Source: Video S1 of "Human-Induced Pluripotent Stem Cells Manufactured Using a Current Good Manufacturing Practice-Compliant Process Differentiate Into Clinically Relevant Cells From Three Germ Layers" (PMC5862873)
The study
The authors take two human iPSC lines, LiPSC-18R and LiPSC-ER2.2, both made from cord blood CD34+ cells, and test directed differentiation protocols for cardiac, neural and endodermal lineages.

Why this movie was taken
It belongs to the cardiac part. A near-confluent flat (2D) layer of LiPSC-ER2.2 on L7 matrix was put in cardiac differentiation medium on day 0, with the Wnt pathway activator CHIR99021 on days 0-2 and the Wnt inhibitor Wnt-C59 on days 2-4, then medium alone. This is day 8. The basic protocol uses 6 µM CHIR99021; the dose is not stated for this movie. Live, unstained cells, transmitted light, Nikon Eclipse Ti inverted microscope; no fluorescent marker, so colours report nothing specific. Single panel. Scale bar 500 µm. Frame interval and real duration are not given, no clock is printed, and many frames are repeats. The pale diamond shape at upper left is not explained.

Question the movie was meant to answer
At this stage, does any part of the cell layer move, and if so where, how far and with what timing?

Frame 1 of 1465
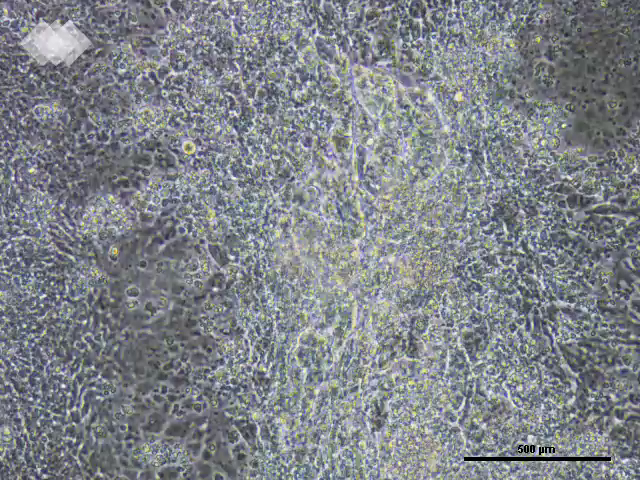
This culture is a human iPSC layer eight days into being steered toward heart muscle. From other work, CHIR99021 inhibits GSK3 and stabilises β-catenin, pushing pluripotent cells into mesoderm; Wnt-C59 then blocks Porcupine, so cells stop secreting active Wnt and part of the mesoderm can become cardiac. Young cardiomyocytes typically start beating at about this age: spontaneous depolarisation admits calcium, myosin pulls on actin in immature sarcomeres, and gap junctions pass the excitation to neighbours. Non-muscle cells attached to them are dragged along passively. The movie therefore tests function without a marker: rhythmic, recoiling movement would point to working, coupled cardiomyocytes.

The layer is no longer uniform. Cells have packed into dense, probably multilayered tissue through the centre, crossed by long strands and folds, while smoother areas to either side hold what look like thin, flattened cells or sparse cover. Toward the right, elongated cells lie in roughly parallel bundles, perhaps stromal or muscle-like. Scattered round, refractile cells are probably dying or loosely attached, common during this differentiation. Shape alone cannot identify cardiomyocytes, and one still frame cannot show beating, so whether any region contracts remains open.

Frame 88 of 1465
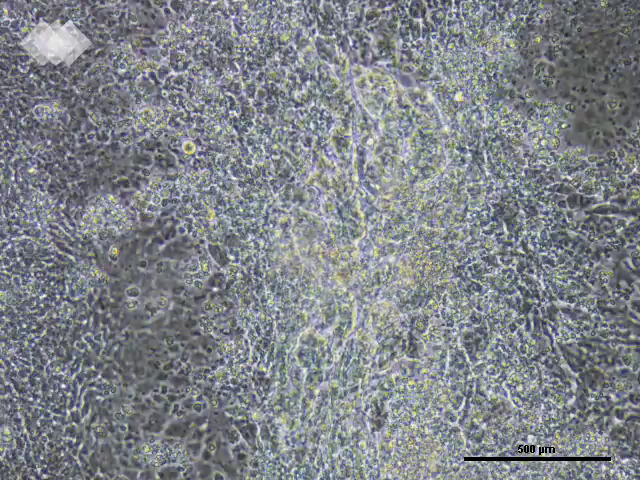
The central tissue completes one contraction and one relaxation here, the first sign that the layer holds working muscle. Within the first few frames the packed cells beside the main strand, on the side facing the round refractile cell, are already displaced about 7 µm along the strand, away from its junction with the arch. They reach about 10 µm near frame 31, are half back by frame 49 and at rest by about frame 70. Tissue farther down the same band moves about 3 µm the opposite way, so the band shortens along its length instead of sliding. The recording jumps and then holds one picture at the start, so the onset cannot be timed.

Opposed movement followed by full recoil fits cardiomyocytes shortening together as calcium rises, then releasing while stretched neighbours and matrix pull them back. The round cell, the thin areas and the elongated bundles do not move, so the pull is spent within the band. The tissue along the arch, across the main strand, begins about 3 µm from where it then settles, possibly the tail of an earlier movement. One cycle cannot show rhythm.

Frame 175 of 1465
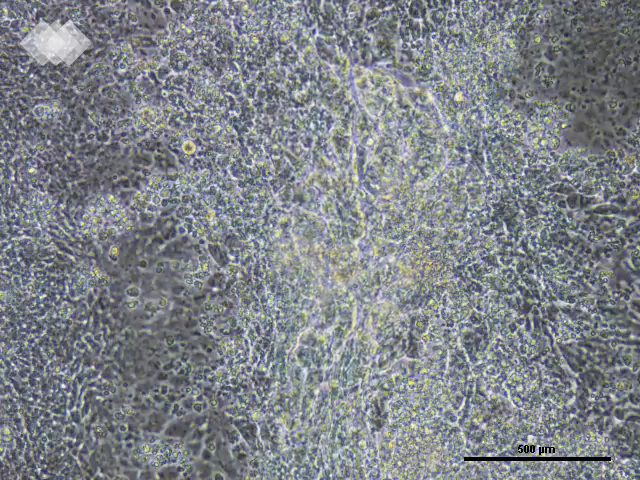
The central tissue contracts again, and a second patch of tissue follows it. After a rest, the packed cells beside the main strand start moving near frame 133, reach about 11 µm along the strand by frame 145, and are half back by frame 169. The far part of the band again moves about 3 µm the opposite way. This repeats the first contraction in place, direction and size, about 115 frames later, which makes contracting cardiomyocytes much the best explanation. By contrast, the general redrawing of texture near frame 91 brings no displacement and is only image refresh.

About 20 frames after the main contraction begins, the tissue under the arch and the far side of the oval it encloses draw toward each other, by 3–4 µm each, and are still drawn in at frame 175 while the main band is nearly relaxed. Passive drag would follow the main pull without such a lag, so this is probably a separate group of cardiomyocytes, excited late through sparse coupling or firing by itself. The round refractile cell and the thin areas stay still.

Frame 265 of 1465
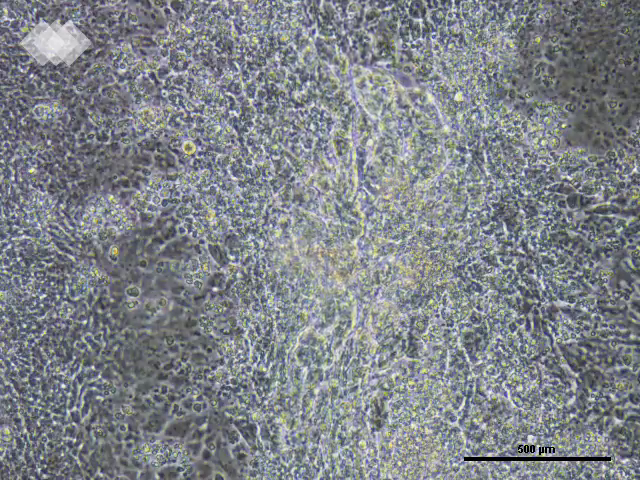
The tissue under the arch relaxes, the whole centre rests, and the main band then begins its third contraction. The arch and the far side of the oval are half back by about frame 196 and within 1 µm of rest by frame 211. Nothing more moves until about frame 253, when the packed cells beside the main strand again shift along it, away from its junction with the arch, reaching about 10 µm by frame 265. The main strand itself is carried about 6 µm in the same direction, and the far part of the band comes about 3 µm the other way.

The rest since the previous onset, close to 117 frames, nearly matches the earlier interval, which suggests a regular pacemaker: cells whose membranes depolarise by themselves and admit calcium at a steady pace. Myosin then pulls the coupled cells of the band together. The round refractile cell, the flattened areas and the elongated bundles keep their places, so this muscle is not deforming the layer around it.

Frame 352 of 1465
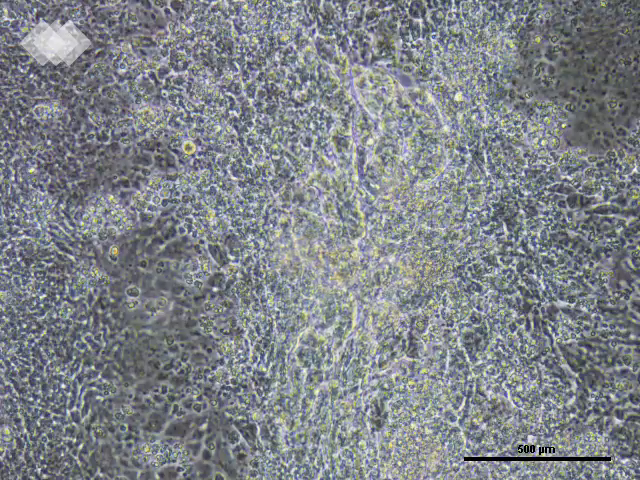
The main band peaks near frame 268 and relaxes, then rests. The packed cells beside the main strand are half back by about frame 283, have lost four-fifths of their displacement by frame 295, and lie within a fraction of a micrometre of their old position at the end. Their cardiomyocytes have probably cleared calcium into stores and out of the cell, so that myosin lets go and stretched neighbours and matrix restore the band. The fall takes longer than the rise, as expected if contraction is triggered quickly but calcium is cleared gradually.

The tissue under the arch makes no delayed contraction this time. It answered the previous beat but not this one, so it is not simply dragged by the main band, which pulled just as hard both times. It may still have been refractory, or the excitation may have died out on the way. The round refractile cell and thin areas remain still.

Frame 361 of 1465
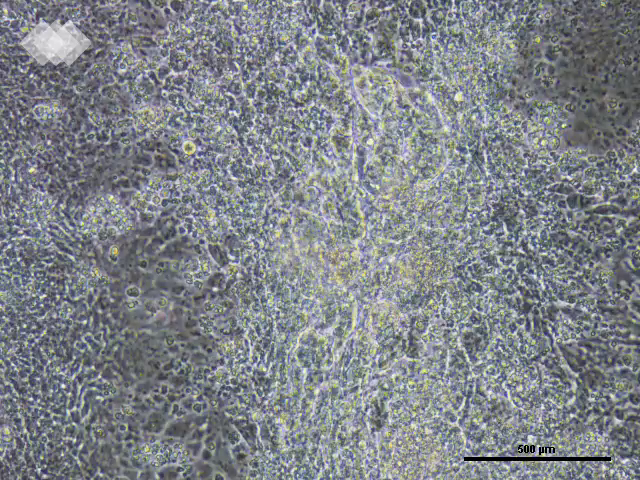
The central tissue is resting between beats over these few frames. The packed cells beside the main strand, the strand itself, the tissue under the arch and the far end of the band all hold their places to within about half a micrometre, far less than the 10 µm they travel in a contraction. Fine texture is redrawn across the whole layer, including the flattened cells and small clusters that never move, so this is image refresh and not a twitch.

The cardiomyocytes are therefore in their relaxed interval, with calcium presumably low and their pacemaker cells slowly depolarising toward the next beat. No pull reaches the round refractile cell or the borders of the thin area.

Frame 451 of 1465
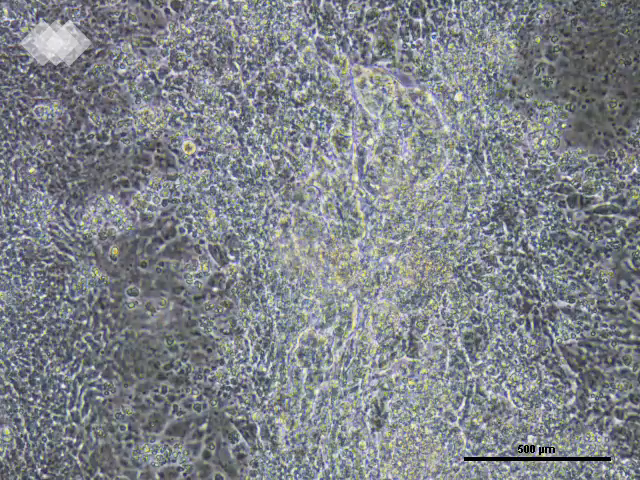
The main band contracts a fourth time, and the tissue under the arch follows. The packed cells beside the main strand start near frame 367, reach about 11 µm along it by about frame 380 and are half back by frame 397. As they relax, the arch and the far side of the oval draw toward each other by 3–4 µm each; they are half-way in by frame 403, about 30 frames behind the main band, and half-way back by frame 439. At the end the band is at rest and the arch tissue has 1–2 µm still to recover.

Onsets of the main band remain close to 120 frames apart, so its pacing is regular. The arch tissue answered the beat before last, missed the previous one and answers again now. That pattern suggests coupling that carries only every second beat, perhaps because these late cells have not recovered excitability in time. The redraw at the last frame brings no new contraction, and the round refractile cell and thin areas stay put.

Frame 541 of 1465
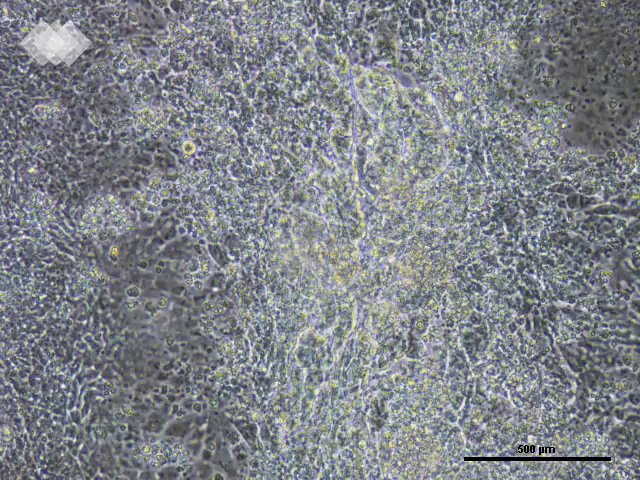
The main band contracts a fifth time, alone. The arch tissue first finishes settling. Near frame 484 the packed cells beside the main strand begin to move along it, peak close to frame 499 at about 10 µm, are half back by frame 520 and lie within half a micrometre of rest at the end. The far part of the band again moves the opposite way, so the tissue shortens and recoils as one strip of coupled cardiomyocytes.

The arch and the far side of the oval make no late contraction. They have now followed the second and fourth beats and stayed still after the third and fifth. The main band pulled equally in all four, so the difference lies in whether excitation reaches and fires the arch cells. The whole layer's texture is redrawn about every 90 frames, but contractions come about every 120, so the two cannot share a cause. Neither the round refractile cell nor the thin areas are drawn in.

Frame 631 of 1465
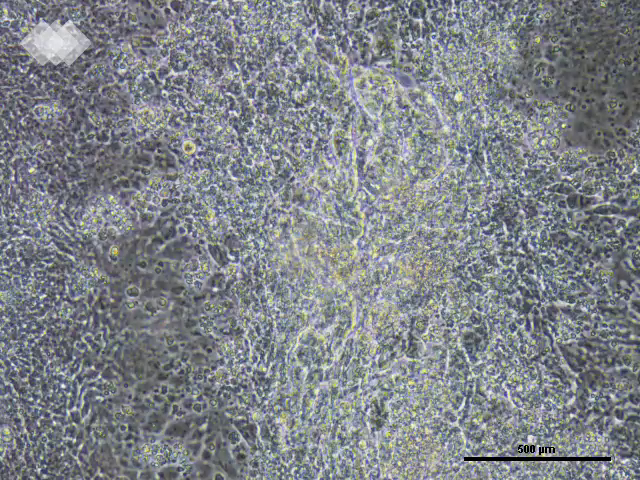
The central tissue rests for most of this interval and then makes its sixth contraction. The packed cells beside the main strand stay still until about frame 616, when they shift along the strand, away from its junction with the arch. They have moved about 10 µm by frame 622 and about 11 µm at the end, roughly a cell's width. The main strand is carried about 5 µm the same way, and the far part of the band comes about 3 µm toward it.

The texture of the layer is redrawn at the last frame, but the displacement was already there several frames earlier, so refresh did not cause it. Movement toward a waist beside the strand's lower end, from both above and below, is what a strip of cardiomyocytes shortening along its length should produce. The strand itself is probably a passive fold or cord carried by the muscle next to it. The round cell and thin areas do not move, so anchored neighbours take up the strain.

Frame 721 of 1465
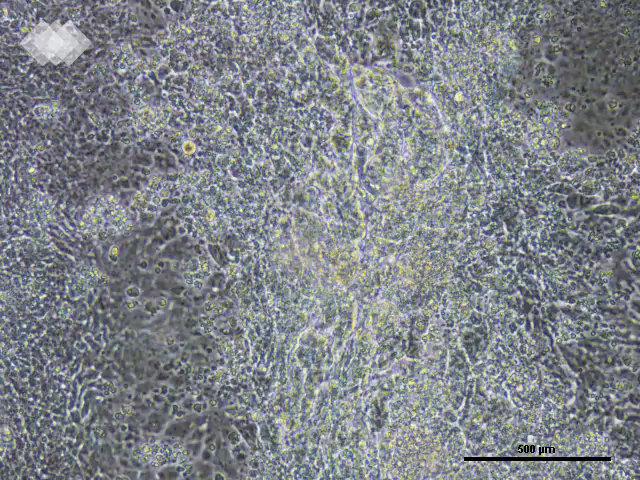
The main band recoils promptly from its contraction, and the tissue under the arch contracts as it does so. The packed cells beside the main strand are half back by frame 646, four-fifths back by about frame 658 and fully at rest well before the end. The arch and the far side of the oval draw toward each other by 3–4 µm each, half-way in by frame 646 and furthest in near frame 661, then are half-way back by frame 682 and settle.

The arch tissue thus moves about 30 frames, a quarter of the beat interval, after the main band, and it has now followed the second, fourth and sixth beats only. In other work, excitation can stall where a thin strip of heart muscle meets a thicker mass it must depolarise, and whether it passes depends on how often it arrives (PMC5874259). Something similar may happen here at the edge of the oval. The round refractile cell and thin areas remain still.

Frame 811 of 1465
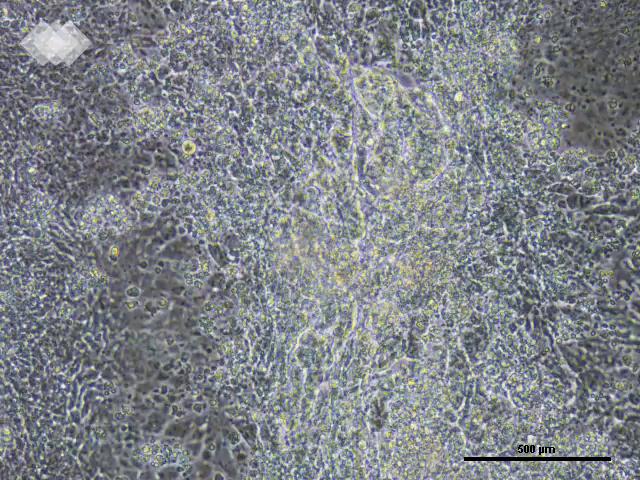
The main band makes a seventh contraction, again without the arch. The packed cells beside the main strand move abruptly near frame 742, travel about 9–10 µm along it by about frame 750, are half back by frame 772 and are at rest by the end, less than a micrometre from where they began. The far part of the band moves the opposite way and returns with it.

The arch and the far side of the oval stay within half a micrometre throughout, although they contracted after the previous beat. The main band's own size and timing hardly change from beat to beat, so its cardiomyocytes are firing together each cycle, and only the arch cells are skipping. These cells may need more than one beat interval to recover excitability, or receive too little current through their gap junctions each time. The round refractile cell and the flattened cells in the thin areas stay where they were, showing no spread of pull.

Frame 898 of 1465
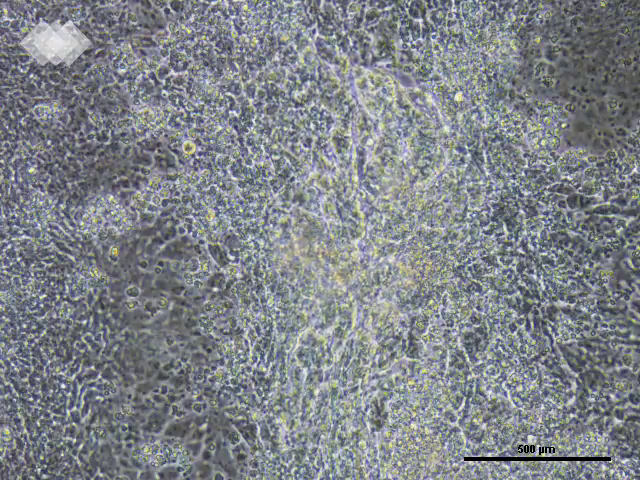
The main band makes its eighth contraction, and the arch tissue follows. After a rest, the packed cells beside the main strand start to move near frame 856, peak at about 9–10 µm close to frame 868 and are half back by frame 892. The arch and the far side of the oval then draw toward each other, half-way in by frame 886, about 24 frames behind the main band. At the end the main band has only about 2 µm left to recover, while the arch tissue is still drawn in by 3–4 µm a side.

The overlap shows two groups in different phases of the same cycle: one with its calcium largely cleared and one probably still holding calcium high and pulling. Elastic drag from the main band would have released with it. Every second beat has now been followed by this late response, which fits a fixed 2:1 relation between them. The round refractile cell, the small bright cell beside the strand's outer edge and the thin areas show no comparable movement.

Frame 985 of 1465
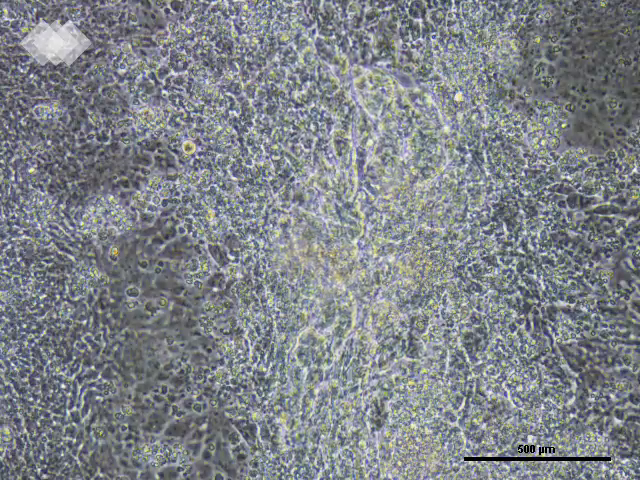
The arch tissue relaxes, the centre rests, and the main band begins its ninth contraction at the end. The arch and the far side of the oval reach their furthest point around frame 910, are half-way back by frame 919 and then settle, while the main band completes its own recoil. Nothing further moves until about frame 979. The packed cells beside the main strand then shift rapidly along it and are displaced nearly 11 µm at frame 985, with the strand carried about 6 µm and the far part of the band coming about 3 µm the other way.

Only one new main contraction occurs in this interval, about 117 frames after the last. Its rise within a few frames fits a calcium rise that reaches the whole strip of coupled cardiomyocytes at nearly the same time. The round refractile cell and the thin areas stay put, so the shortening is again confined to the central tissue.

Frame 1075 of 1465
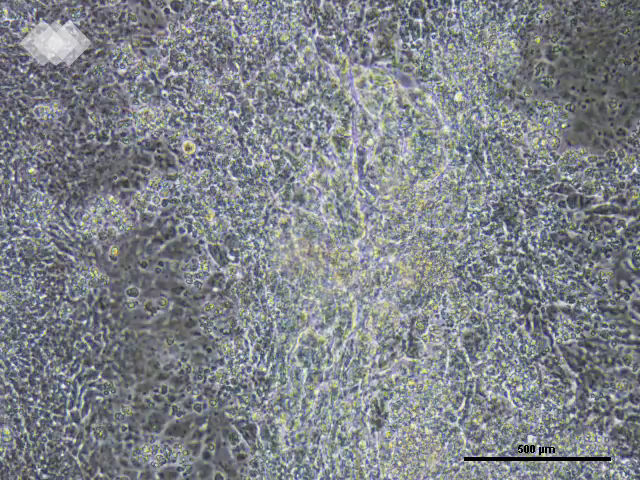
The main band recoils from its ninth contraction and then rests for the remainder of the interval. The packed cells beside the main strand are half back by about frame 1009, four-fifths back by frame 1021 and indistinguishable from their resting position at the end. The band's cardiomyocytes have probably cleared their calcium, and stretched neighbours and matrix have drawn the strand and overlying cells back with them. No second main contraction follows in this interval.

The arch and the far side of the oval do not respond this time, as expected if they answer only alternate beats. The general redrawing of texture near frame 991 falls during the recoil but affects still regions equally, so it adds nothing. The round refractile cell, the flattened cells and the elongated bundles keep their places. The long rest after each twitch suggests that the pacemaker cells, more than the speed of relaxation, set the pace.

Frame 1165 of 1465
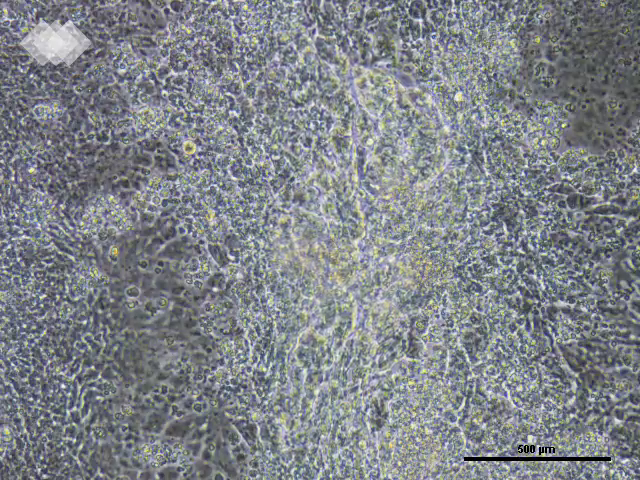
The main band makes its tenth contraction, and the arch tissue follows. The packed cells beside the main strand move suddenly near frame 1099, reach about 11 µm along the strand by frame 1105, and are half back by frame 1129 and almost at rest by the end. The arch and the far side of the oval draw toward each other by 3–4 µm each; they are half-way in by frame 1129, furthest in near frame 1147, and still about 2.5 µm from rest at frame 1165.

The main contraction began 120 frames after the last, and the arch lagged it by about 30. In modelling work, connecting cells such as fibroblasts between poorly coupled heart muscle cells can delay conduction or block it (PMC10891142). Non-muscle cells around the oval might act this way, though nothing here identifies them. The pull covers a band over 1 mm long but under half a millimetre wide, and the round refractile cell, the thin areas and the parallel bundles lie outside it and do not move.

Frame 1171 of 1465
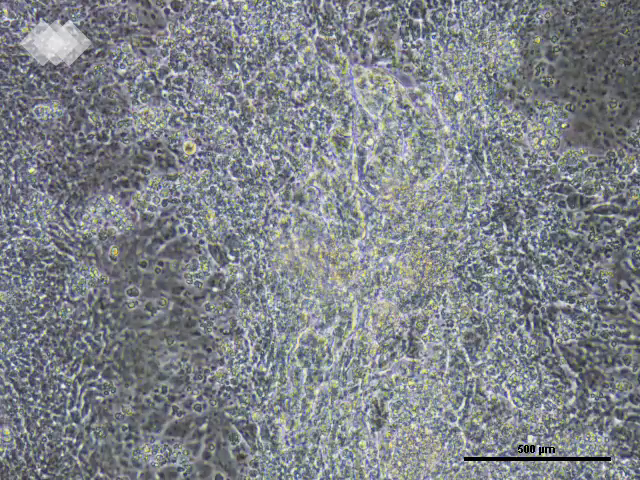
The arch tissue is finishing its relaxation over these few frames while the main band rests. The far side of the oval and the tissue under the arch each move a little farther apart, from about 2.5 µm off their resting places to between 1 and 2 µm. The packed cells beside the main strand hold to within a few tenths of a micrometre of rest. The late group of cardiomyocytes is therefore still letting go after the early group has done so.

Fine texture sharpens across the whole layer, including around the round refractile cell, the small bright cell below it and the tissue borders, which do not move. That part is image refresh. No new contraction begins.

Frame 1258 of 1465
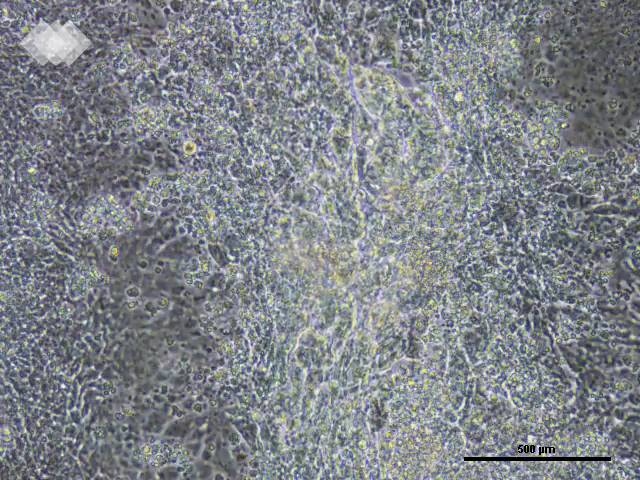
The arch tissue settles, and the main band then makes its eleventh contraction, alone. The far side of the oval is about 1 µm from rest by frame 1180. After a quiet stretch the packed cells beside the main strand move along it near frame 1222, reach about 10–11 µm by about frame 1230 and are half back by frame 1252. At the end roughly 3 µm of their displacement remains, so the cardiomyocytes are still relaxing.

The arch and the far side of the oval show no late contraction by frame 1258, although by this time after the previous beat they were already well drawn in. Their alternate responses continue, while the main band's strength stays the same. The hooked strand and its neighbours soften because the muscle beneath or beside them moves. The round refractile cell, the thin areas and the parallel bundles stay put, so the pull does not visibly leave the central band.

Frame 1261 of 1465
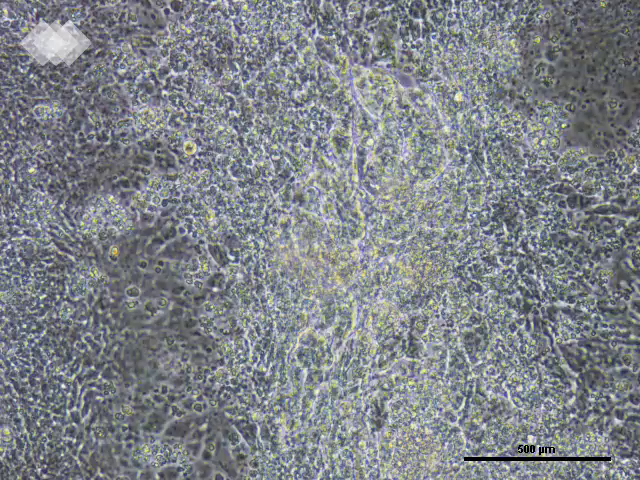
The main band is in the last part of its relaxation over these three frames. The packed cells beside the main strand lie about 3 µm from rest at first and about 2.5 µm at the end, a small step of the recoil that follows each contraction. The tissue under the arch and the far side of the oval remain at rest, so the late group has not answered this beat.

Texture is redrawn everywhere at the last frame, including over the round refractile cell, the small bright cell below it and the elongated bundles, all of which keep their places. The changing outlines of the hooked strand and the arch are mostly this refresh; only the slight return of the main band reports the muscle.

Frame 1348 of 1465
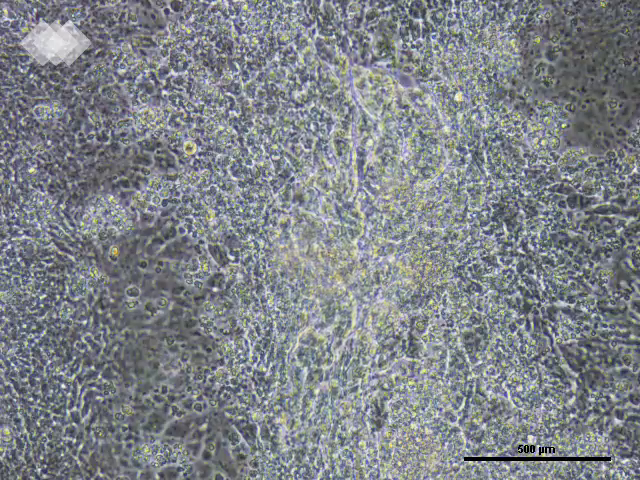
The main band finishes relaxing, rests, and makes its twelfth contraction at the end. The packed cells beside the main strand lose their last few micrometres of displacement early in the interval and then hold still until about frame 1342. They then shift rapidly along the strand, away from its junction with the arch, and are displaced about 11 µm at frame 1348. The main strand is carried nearly 6 µm in the same direction, and the far part of the band comes about 3 µm toward it.

Eleven onsets have now been visible, spaced 114–126 frames apart and averaging 120, so the cardiomyocytes follow a regular pacemaker. The movement returns to the same cells, in the same direction and with almost the same reach, which focus drift or image refresh would not do; the next refresh has not yet come. The arch tissue has stayed still since the previous beat. The round refractile cell, the thin area and the elongated bundles remain in place.

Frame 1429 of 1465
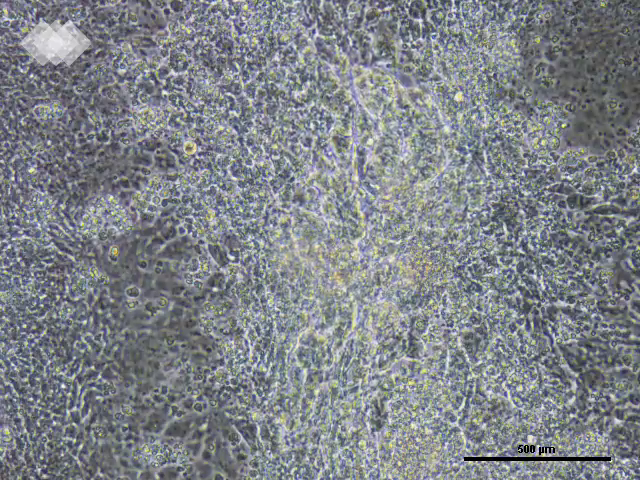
The main band recoils from its twelfth contraction, and the arch tissue answers late. The packed cells beside the main strand are half back by frame 1372, four-fifths back by frame 1384 and at rest by the end. The arch and the far side of the oval then draw toward each other by about 3 µm each, half-way in by frame 1390 and furthest in near frame 1408, and are half-way back by frame 1426. About 1 µm remains at frame 1429.

The lag, nearly 50 frames, is the longest so far, though held pictures may exaggerate it. The arch tissue has now followed the second, fourth, sixth, eighth, tenth and twelfth beats and none of the others. Such steady alternation ties it to the main band: an independent pacemaker would be expected to drift in phase. Probably excitation crosses slowly to cells that recover too slowly to take every beat. The thin areas and elongated bundles stay still.

